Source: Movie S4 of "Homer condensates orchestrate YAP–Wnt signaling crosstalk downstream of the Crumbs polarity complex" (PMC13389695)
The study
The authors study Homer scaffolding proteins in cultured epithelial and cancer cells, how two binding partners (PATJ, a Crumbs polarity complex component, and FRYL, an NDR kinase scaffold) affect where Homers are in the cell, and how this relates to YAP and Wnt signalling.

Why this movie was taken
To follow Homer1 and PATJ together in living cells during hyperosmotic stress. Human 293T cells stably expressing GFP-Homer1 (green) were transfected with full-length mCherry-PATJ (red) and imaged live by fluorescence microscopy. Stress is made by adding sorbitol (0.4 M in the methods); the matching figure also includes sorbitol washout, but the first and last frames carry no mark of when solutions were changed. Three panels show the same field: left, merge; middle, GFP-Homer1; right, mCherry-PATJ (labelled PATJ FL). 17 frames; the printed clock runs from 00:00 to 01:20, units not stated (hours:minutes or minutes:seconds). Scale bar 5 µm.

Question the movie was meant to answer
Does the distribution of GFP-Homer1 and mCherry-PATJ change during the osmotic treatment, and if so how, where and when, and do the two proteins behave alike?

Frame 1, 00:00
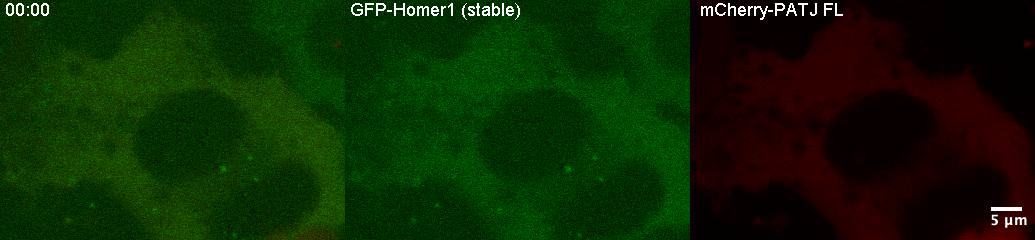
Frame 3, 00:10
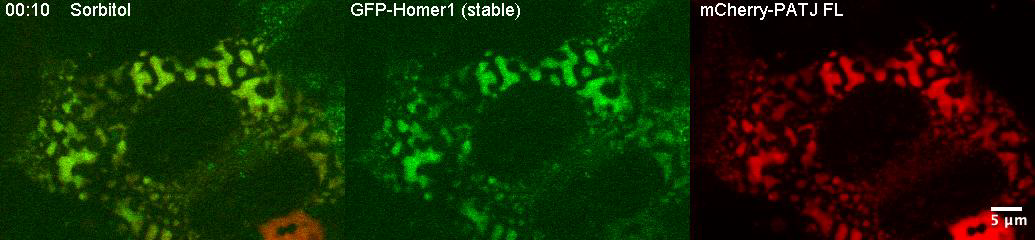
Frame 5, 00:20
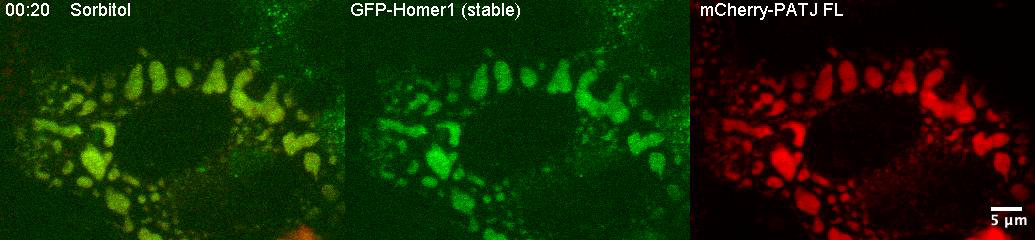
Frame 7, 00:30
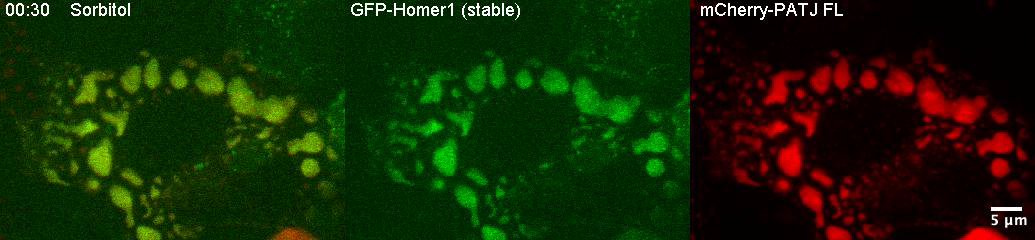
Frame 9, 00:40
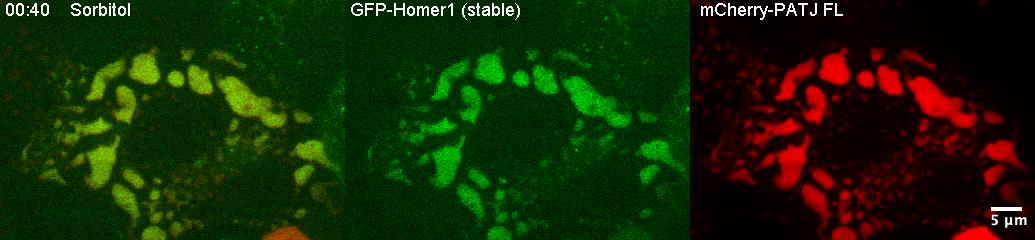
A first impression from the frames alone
The dilute phase under sorbitol is poorer than the pre-stress cytoplasm, so the condensation threshold itself seems to fall. Seen: at 00:00 and 00:05 PATJ and Homer1 are even at a moderate level. From 00:10 the cytoplasm between bodies is darker than that, nearly background for PATJ. Before stress, the strongly PATJ-expressing neighbour is brighter than the main cell, with no resolved bodies in its visible part. Established: in a simple one-component system with a fixed saturation concentration, concentrating a single-phase solution leaves a dilute phase at saturation, which cannot be below the starting concentration. Inference: loss of water that only raises scaffold concentration does not explain the result. Sorbitol probably also strengthens the interactions, through crowding, ions, or rapid signalling such as phosphorylation. Multicomponent co-condensation could also lower the dilute level of each scaffold.

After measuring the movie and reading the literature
Sorbitol empties cytoplasm between PATJ–Homer1 bodies
In the one cell that could be measured, shrinking with sorbitol left the space between the new PATJ–Homer1 bodies with less signal from both proteins than before the stress, so simply concentrating these two proteins is not an easy explanation, although packing of organelles into that space was not tested.

The tests that would settle the cause cannot be run here: there is no organelle or volume marker, no calibrated z-stack, no second measurable co-expressing cell and no comparison of osmolytes, crowders or inhibitors.

What is seen is clear but narrow. In 1 of 1 main cell and in 12 of 12 sorbitol frames, the space between the bodies is darker than the starting cytoplasm in both channels. PATJ falls from 41-43 display units to a gap median of 22-28; Homer1 falls from 68-69 to 46-49. With the same-frame nucleus subtracted, about 30-50% of the PATJ signal and 10-45% of the Homer1 signal remains. With a fixed far background, PATJ falls only to about half. Some 39-55% of gap pixels lie below R=25, against under 2% before.

A display artefact is unlikely. In-plane signal rises about 1.4-2.1-fold and blur would brighten the gaps. A small drift in background noise remains. Unstressed cells with droplets show a bright dilute phase.

A single protein with a fixed threshold cannot leave a dilute phase below its starting level. Two partners can, for one of them, but both falling is hard to obtain with fixed interactions (inference). After washout the bodies are gone in the first frame and the cytoplasm is even, so it was probably not supersaturated before. The most likely reading is that sorbitol changes the conditions for condensation. Crowding is the leading candidate only because of work on other proteins.

Several measurements weaken this. Bodies take up cytosol, so gaps may be packed with organelles; a two- to three-fold loss of accessible space would remove most of the effect. Red in-plane signal stays 1.5-1.7-fold high after washout, so that reference is not clean. With Homer1 alone (S1) the gaps do not clearly fall in the first two sorbitol frames and then fall by about 40%, with noisy washout values; cruder percentiles in S1 show no fall. The strongly expressing neighbour was indeed bright and without bodies before stress, but its Homer1 hardly changes and it leaves the frame. The PATJ-negative neighbour is inconclusive. Bodies are mostly immobile, so equilibrium is assumed.

The source paper shows the dark gaps in Fig. 5H and names a threshold and crowding in Fig. 5N; I found no dilute-phase measurement there. The nearest paper, a review of hyperosmotic phase separation, already says that such stress can reshape the phase diagram. What is left is one measured example of a known kind.

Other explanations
1. Organelle exclusion (about 25%): bodies take up cytosol and the gaps fill with mitochondria, ER and vacuoles. For: dark holes exist before stress and bodies fill 52-77% of the masked area. A 2-3-fold loss of accessible space would bring the true dilute level close to the start. Against: the darkest gap pixels come close to nuclear level, though that is also what an organelle gives. Untested.
2. Two-component co-condensation with fixed interactions (about 8%): one partner can fall on concentration. Both falling together is hard to obtain with a simple solubility product; a third concentrated component or a re-entrant boundary could do it.
3. Plane selection (about 4%): bodies lie at the cortex and in the cytoplasm. In-plane signal rises, which speaks against draining of the plane.
4. Gain or contrast change (about 2%): a small noise drift exists, but bodies brighten and the nucleus does not dim in red.
5. Supersaturated pre-stress cytoplasm (about 1%): washout to one phase speaks against it.

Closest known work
Nearest: PMC7948973 (opened, passages read), review of hyperosmotic phase separation: perturbations can reshape the phase diagram, and compression raises concentration and crowding together. Same idea; other proteins; no dilute-below-start measurement in the passages read.
PMC7921423 (opened, passages read): ASK3 in HEK293A; modelling with obstacles, and Ficoll or PEG but not NaCl in vitro, point to crowding. Same kind of cause, one scaffold.
PMC8289413 (opened, passages read): solubility product in heterotypic condensates, simulation; frame for rival 2.
PMC12262303 (opened, searched): DCP1A condensates; passages returned concern diffusion.
PMC13389695: source, opened.
Left as new: only the measured fall of both PATJ and Homer1 between bodies, in one cell.

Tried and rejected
Whole-cell percentiles in S1 showed no fall below pre-stress (5th percentile 35-36 before, 36-37 late, higher early); they are blurred by unresolved puncta, so a spot-excluded ring was used. The PATJ-negative neighbour in S4 gave mixed results: region A fell from 62-63 to 47-57, region B rose to 79 and later fell to 54-57, puncta included, so no conclusion. The earlier suggestion that PATJ makes Homer1 depletion deeper is dropped: one cell each, different settings. Body fraction from the closing mask is biased high. Title searches for two known osmotic-condensation papers did not return them, so they are not cited.

